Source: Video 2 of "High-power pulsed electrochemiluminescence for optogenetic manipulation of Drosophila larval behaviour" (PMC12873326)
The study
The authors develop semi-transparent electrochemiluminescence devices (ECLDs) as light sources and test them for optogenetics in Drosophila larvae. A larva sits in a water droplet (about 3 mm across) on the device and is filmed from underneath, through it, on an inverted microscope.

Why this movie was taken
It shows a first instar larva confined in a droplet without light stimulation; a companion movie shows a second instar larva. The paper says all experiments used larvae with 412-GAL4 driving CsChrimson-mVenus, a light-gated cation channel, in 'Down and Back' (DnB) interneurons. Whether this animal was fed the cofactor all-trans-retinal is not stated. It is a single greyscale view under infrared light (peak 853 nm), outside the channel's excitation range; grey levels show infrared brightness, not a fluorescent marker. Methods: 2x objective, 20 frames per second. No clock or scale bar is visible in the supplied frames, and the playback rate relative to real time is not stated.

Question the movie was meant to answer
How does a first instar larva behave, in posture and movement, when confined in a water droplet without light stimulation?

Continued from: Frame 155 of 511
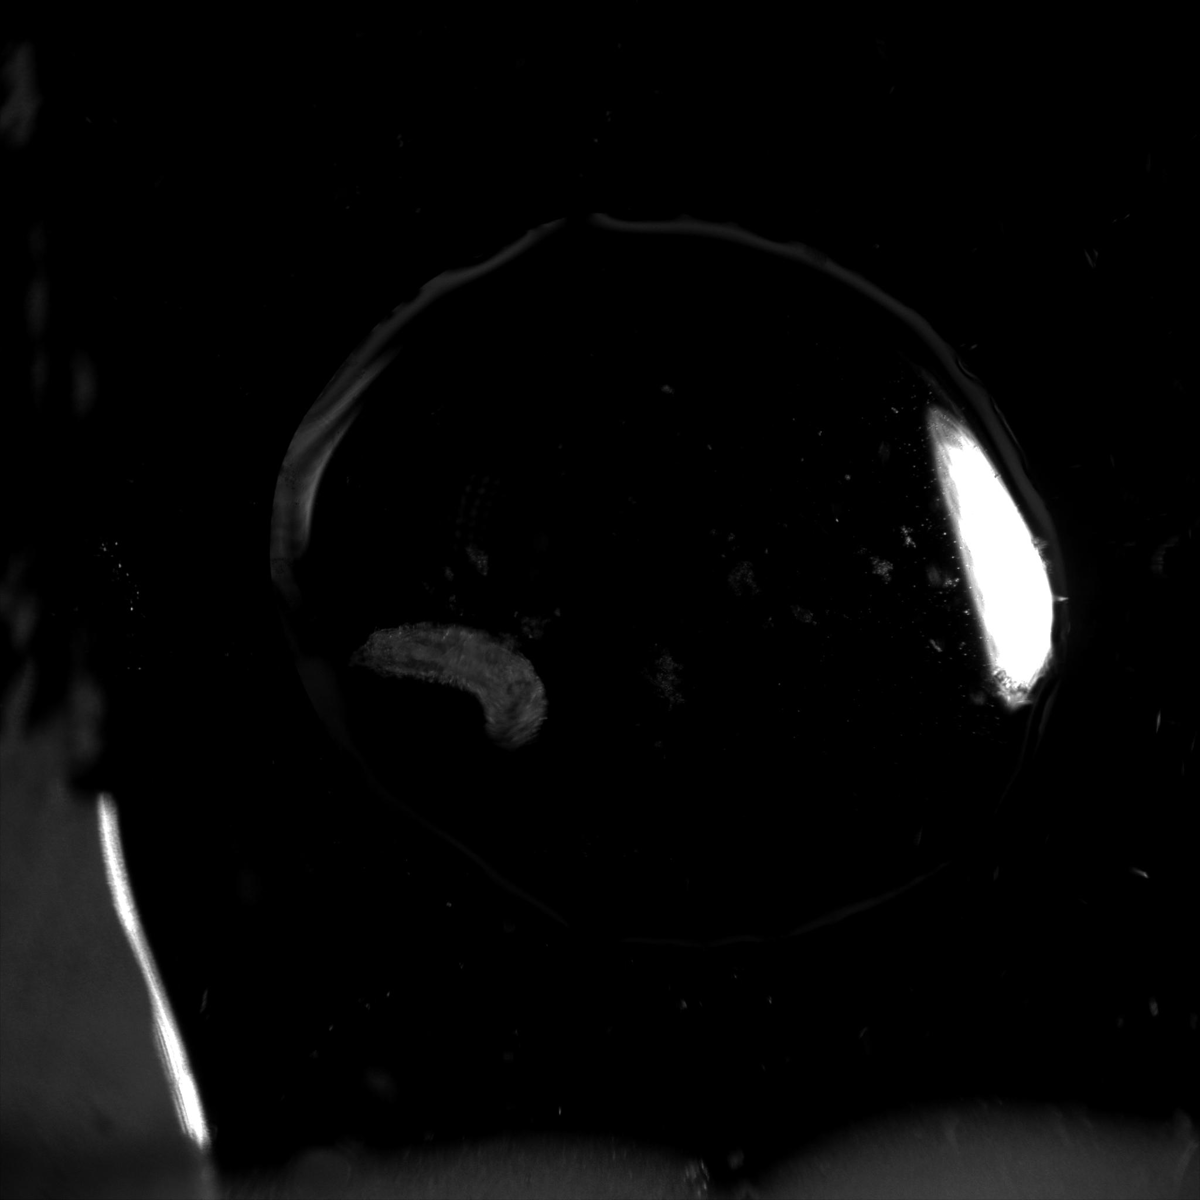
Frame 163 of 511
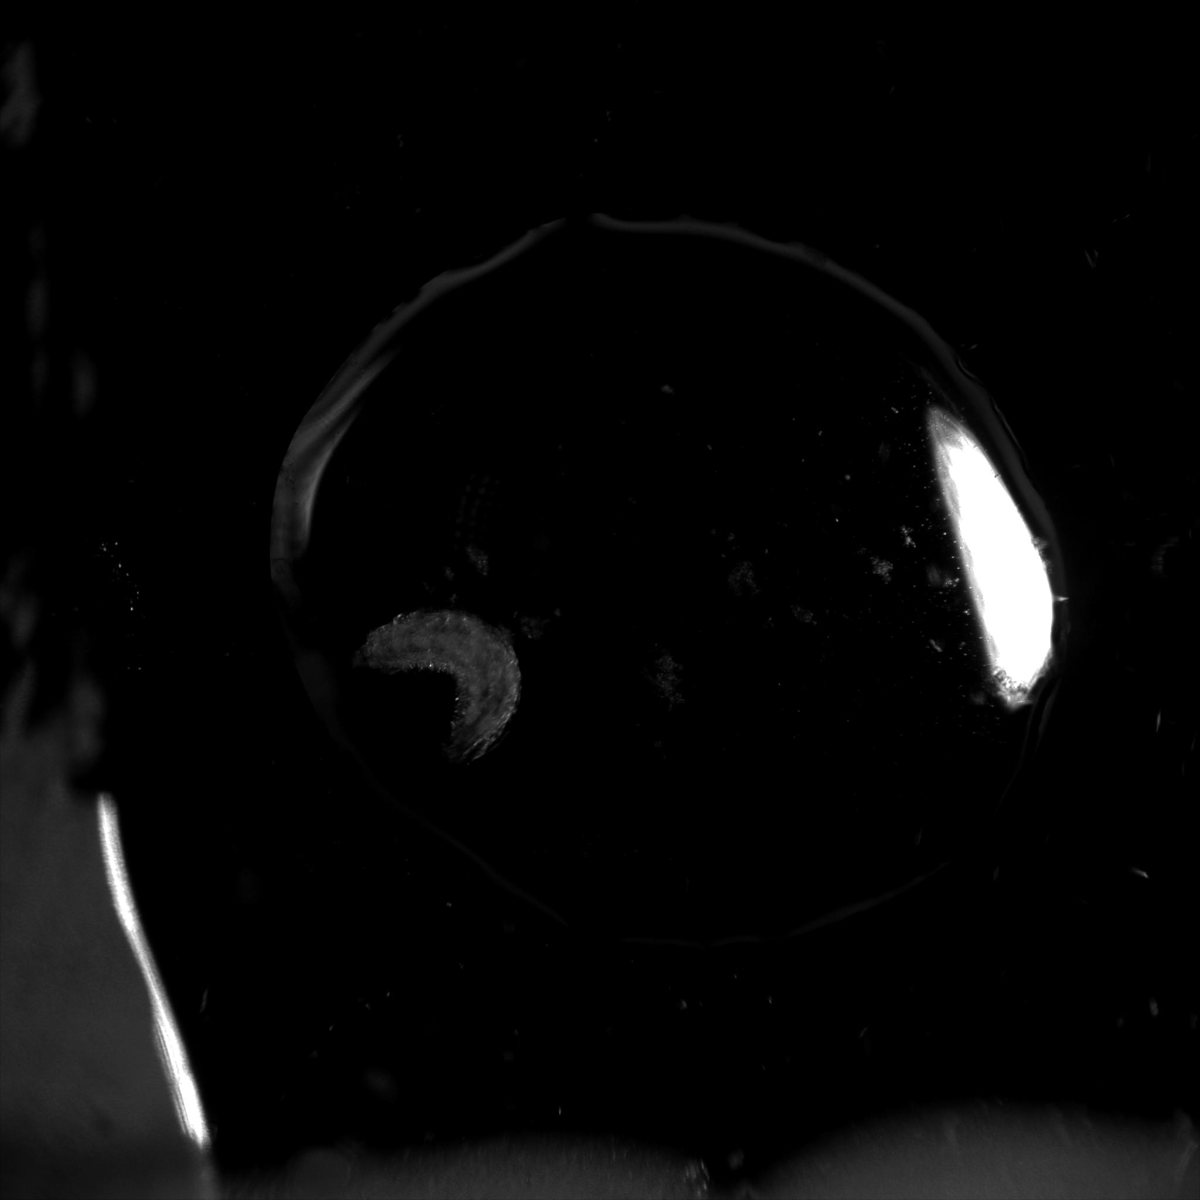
The larva now bends into a whole-body C, the first in the movie. The curve, sharpest in the front third before, spreads rearward through the middle segments while the head tip pushes out again, tapered, and turns back toward the rear end. Tip and tail come about a quarter closer, yet the body is slightly longer along its curve, so this is bending rather than further retraction. Most of the change comes in the first half of the interval, then slows; the rim-side end remains the pivot.

Longitudinal muscles along the inner flank probably contract across more segments, while front segments relax and haemolymph pressure re-extends the head. The finely serrated inner edge fits cuticle crumpled on the shortened side. Passive bending of the trunk as the extending head pushes against water is less likely to shape the whole curve.

No light stimulus is given, so a C-shape alone is not a signature of DnB activation in this setting. The larva may be searching or attempting escape; no roll follows yet.

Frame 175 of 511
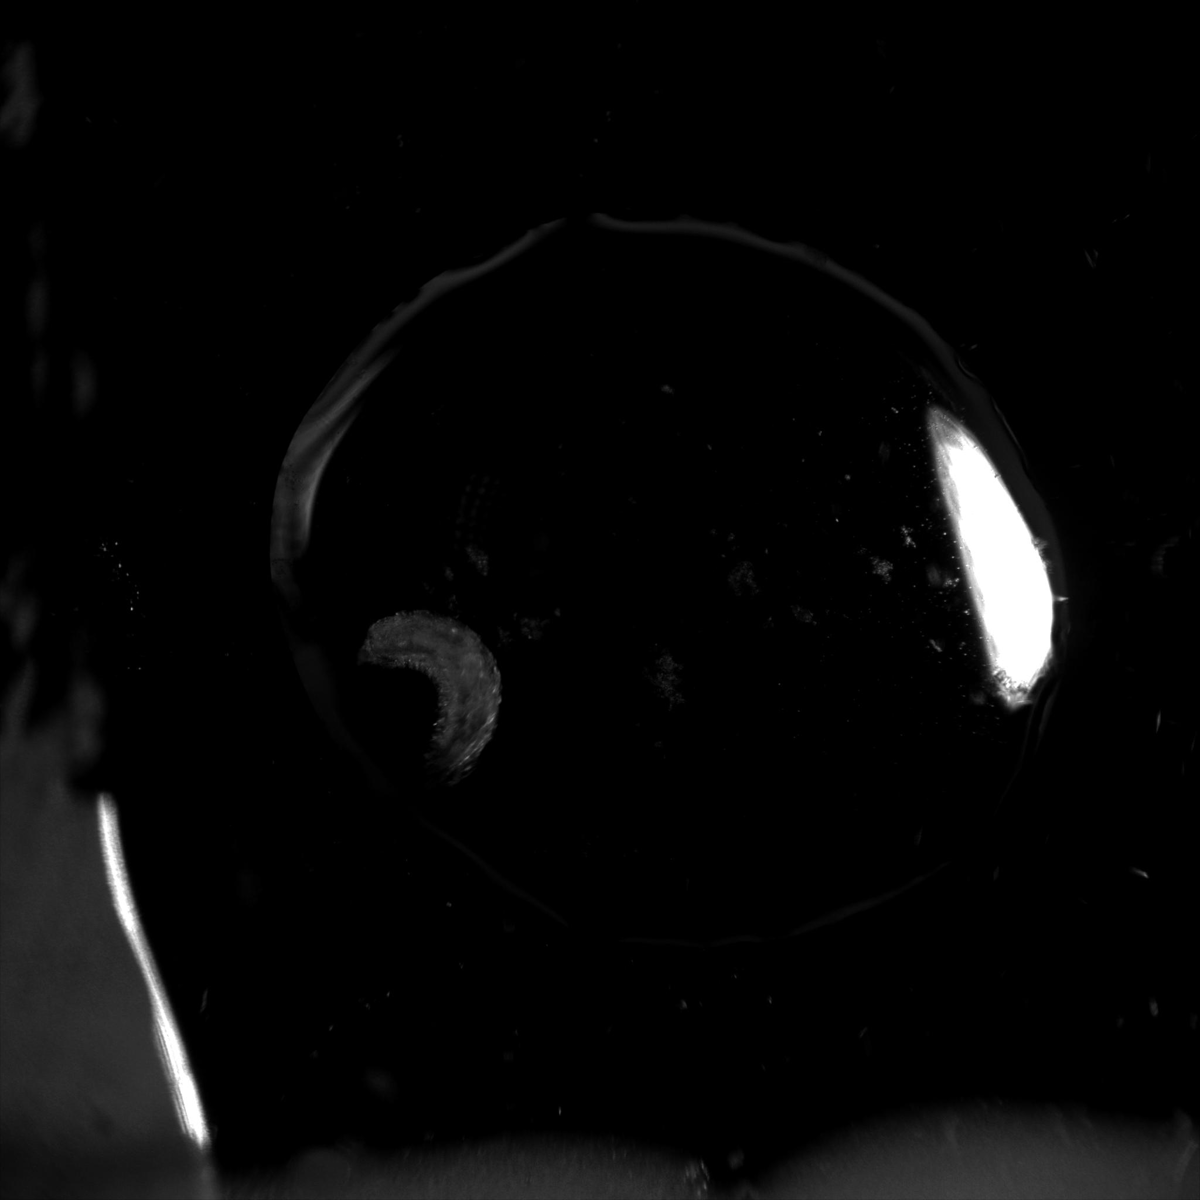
The larva holds the C but redistributes it, turning a tight fold into a smoother, shallower arc as its head reaches farther. The inner corner rounds out, and the middle of the body swings toward the concave side while the head pushes onward past its earlier position. The gap between the ends stays about the same and the arc becomes roughly a sixth shallower, without clear lengthening overall. The change is gradual, slower than the preceding fold.

Longitudinal muscles on the inner flank probably remain active, but share the shortening among more segments as the strongest contraction near the fold eases. Haemolymph displaced by the blunter, slightly drawn-in rear may help extend the front. That could also be the start of a crawling stroke, but I see no contraction wave travelling forward. Elastic recoil of the cuticle could produce some of the rounding too.

The larva sustains this C without light stimulation, with no clear roll, so it looks more like a held turn or search than completed escape rolling.

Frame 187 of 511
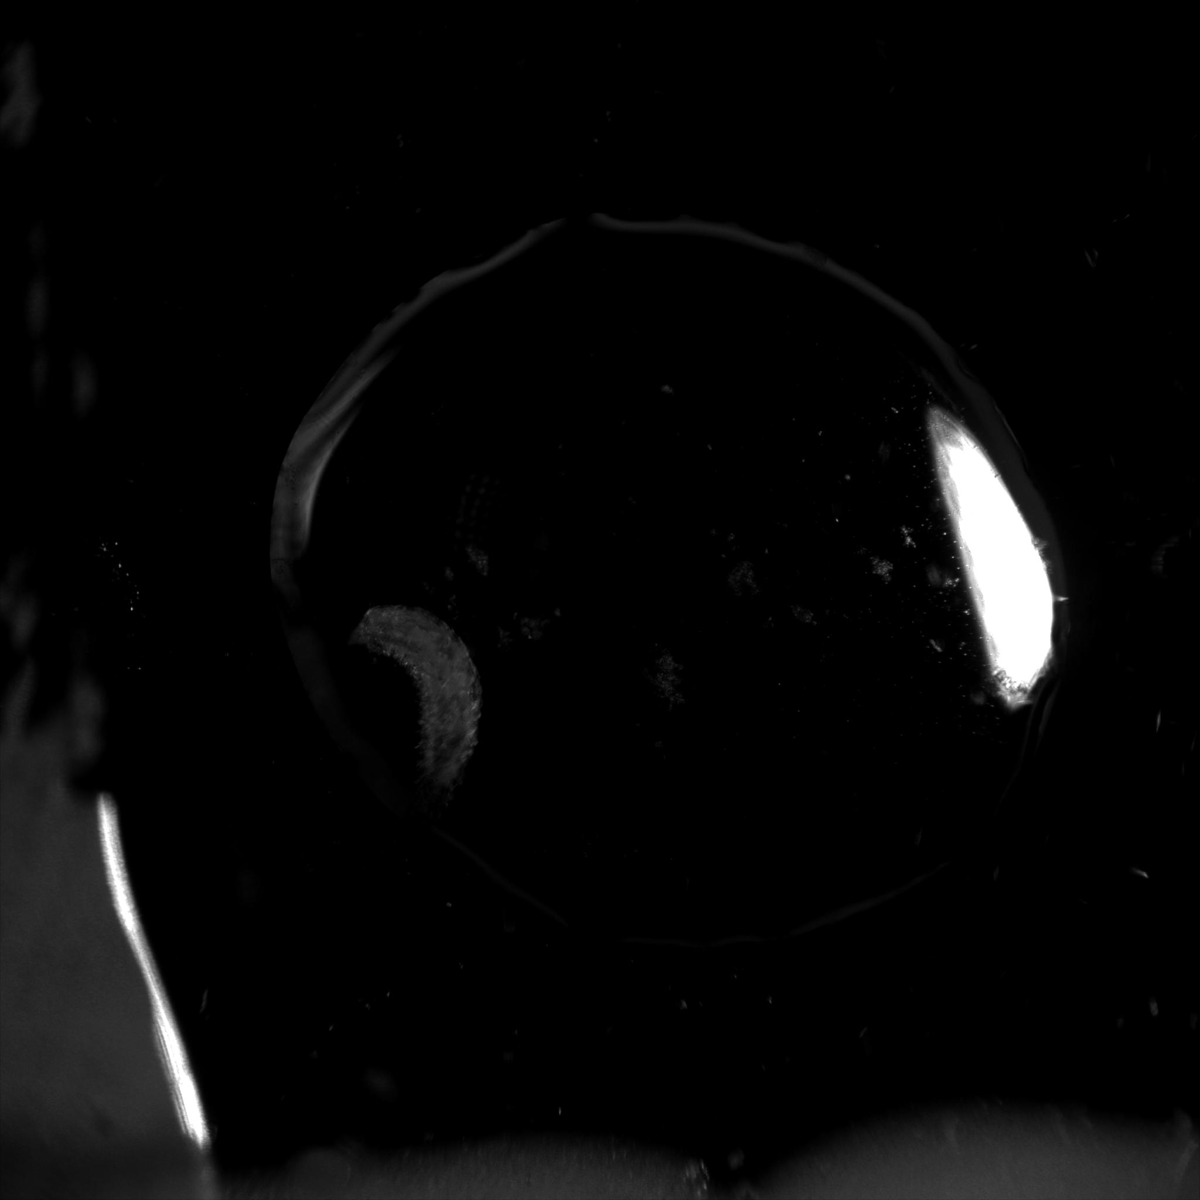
The larva opens the C into a shallower crescent, continuing the previous relaxation, and its head reaches the edge region of the droplet. The gap between its ends widens by about a fifth while the body lengthens by only a few percent along its curve, and the middle moves farther toward the concave side. Most of the change comes in the first half of the interval; the posture then nearly settles.

Longitudinal muscles on the inner flank probably ease, and elastic cuticle and haemolymph pressure open the curve. The remaining curve suggests some one-sided tone persists, although a slack body could also hold a shallow bend in water. The head may slow because it meets the rim, but its tip is too faint to confirm contact.

The rear also pushes slightly outward and now looks tapered, so shape alone does not separate head from tail; mobility remains the better evidence. The C eases without visible rolling, favouring a turn or search over completed escape.

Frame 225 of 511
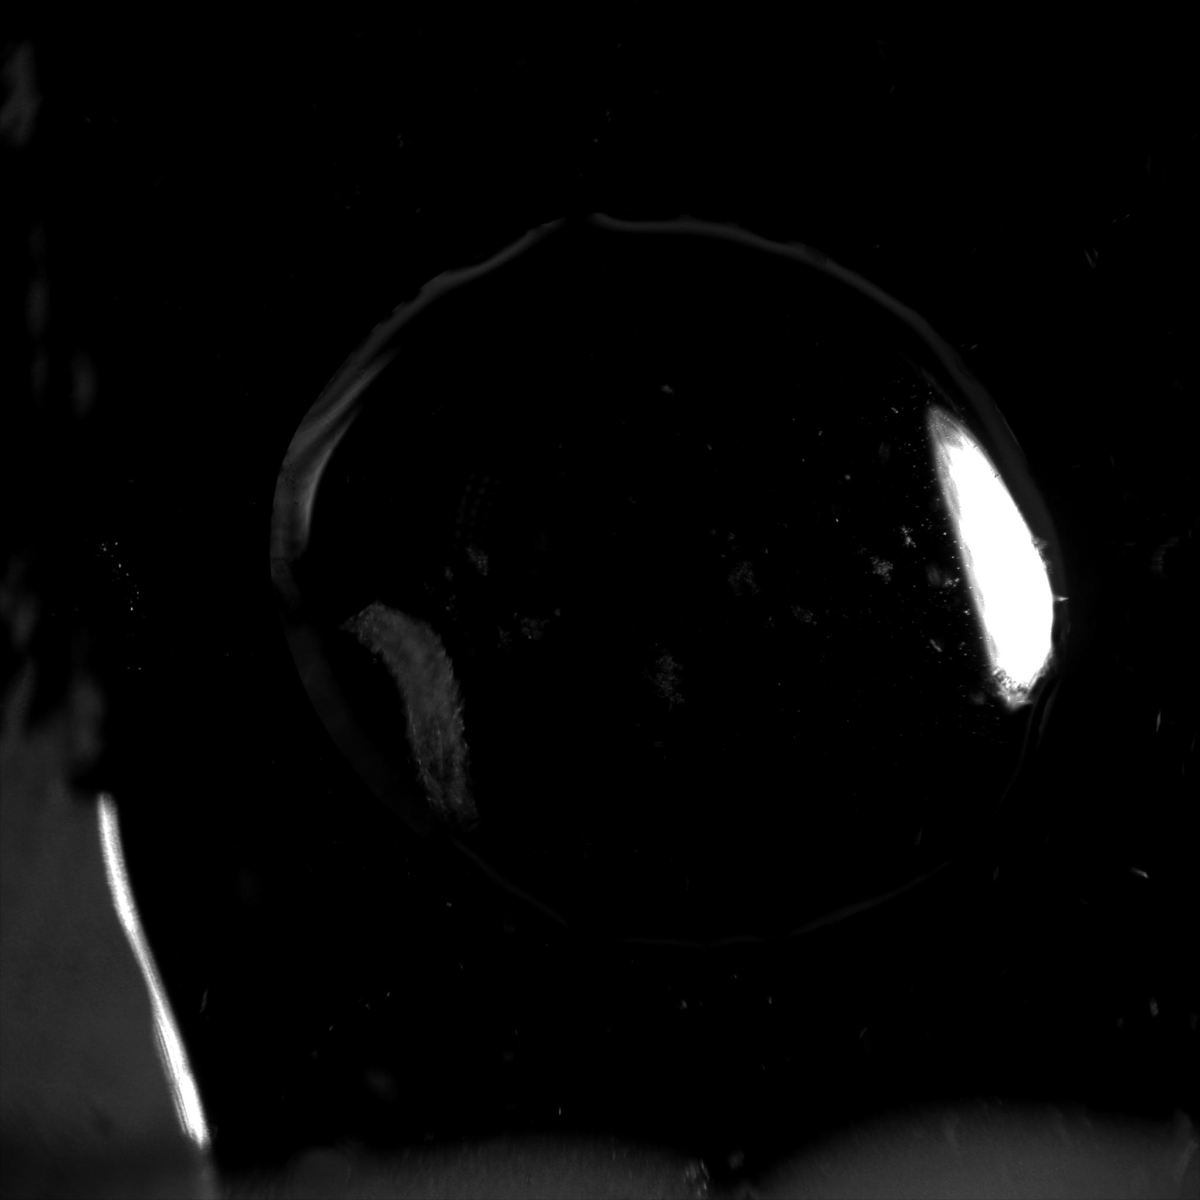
The larva keeps unbending, turning the crescent into a straighter body with a hooked rear, while its head swings outward along the inside of the droplet's edge. The gap between its ends widens by roughly a quarter and the body lengthens by nearly a tenth along its curve, so loss of bend and re-extension go together. The opening is slow at first. The head end then moves more briskly, and late in the interval the trunk shifts toward the former concave side, apparently still moving at the end.

Inner-flank muscles probably relax in the front and middle segments while one-sided tone lasts longer near the rear, and haemolymph pressure lengthens the relaxed segments. Active contraction of the opposite flank could also straighten the front, and the rim may deflect the head, though contact remains unconfirmed.

The rim-side end is now the more pointed and the mobile end blunter, which further weakens my use of taper to identify the head. The larva opens the C without visible rolling or clear travel.

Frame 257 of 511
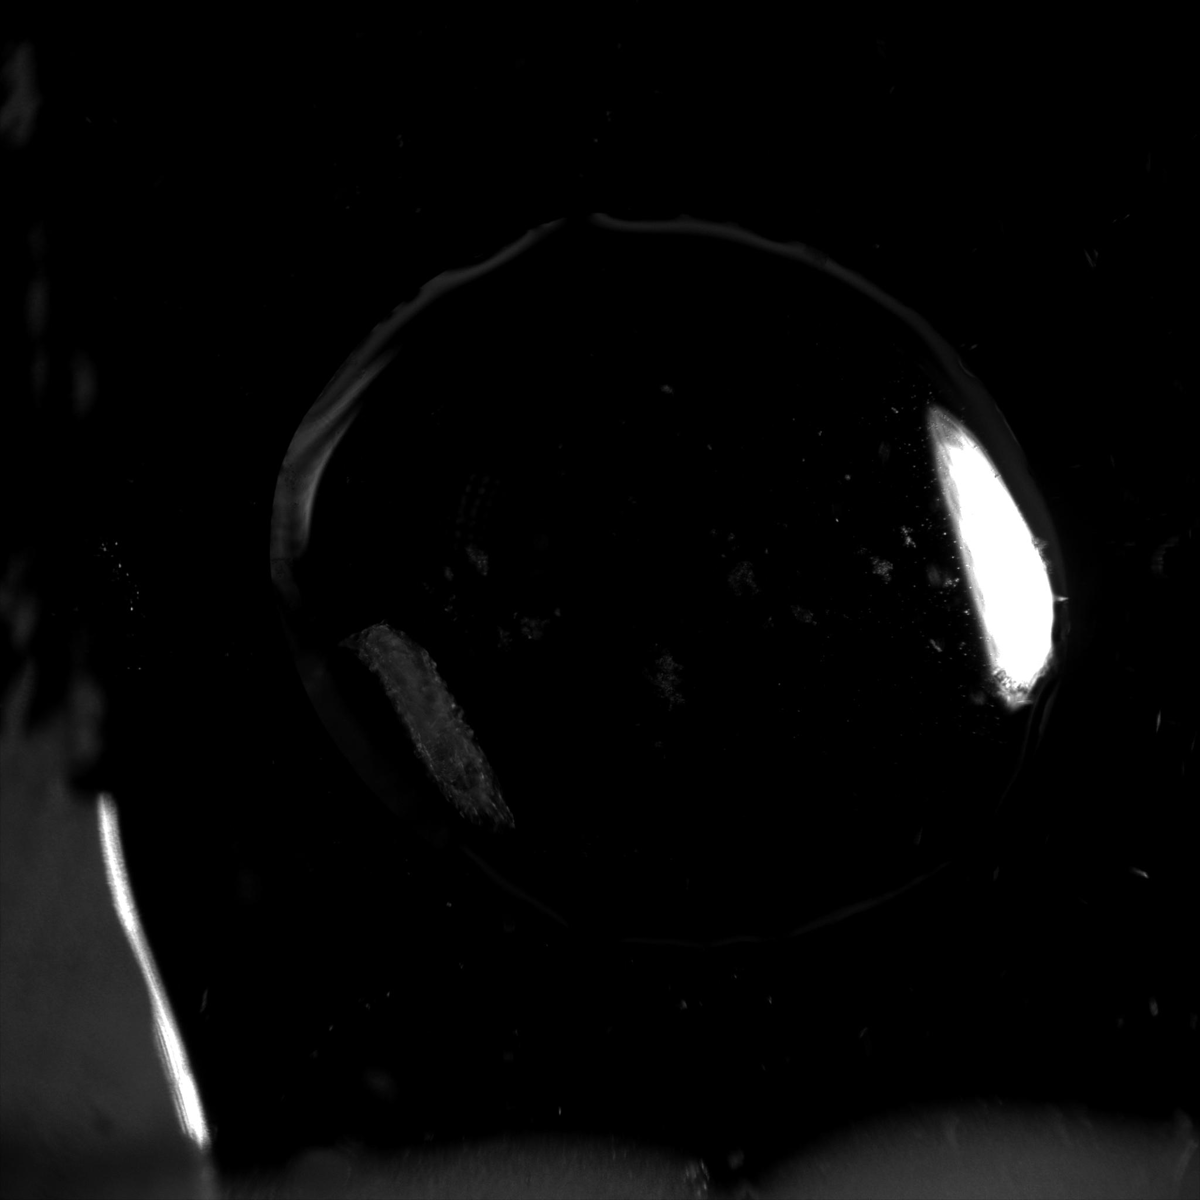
The larva interrupts its unbending with another small retract-and-bend stroke, then finishes straightening. In the first ten frames or so it shortens by several percent, the rear slips inward, and the front curls back toward the rim, partly re-forming the crescent. It then re-extends and unbends more slowly, ending almost straight with its front half swung a further 20 degrees or so away from the former concave side. The rear hook shrinks to a short, off-centre point, and length along the curve ends close to where it began.

Longitudinal muscles on both flanks probably contract briefly, harder on the rim-facing one, and then relax as elastic cuticle and haemolymph pressure restore a straight tube. The setback shows that opening from the C is not just passive recoil: the larva resumes active strokes before it is straight. Weak contraction of the opposite flank could help straighten it, and the rim may guide or trigger the movement.

The rear slides about 6% of body length along the rim toward the front. Straightening could drag it that way; I see no contraction wave that would make it a crawling step. The larva has left the C without visible rolling, supporting a turn that reoriented it.

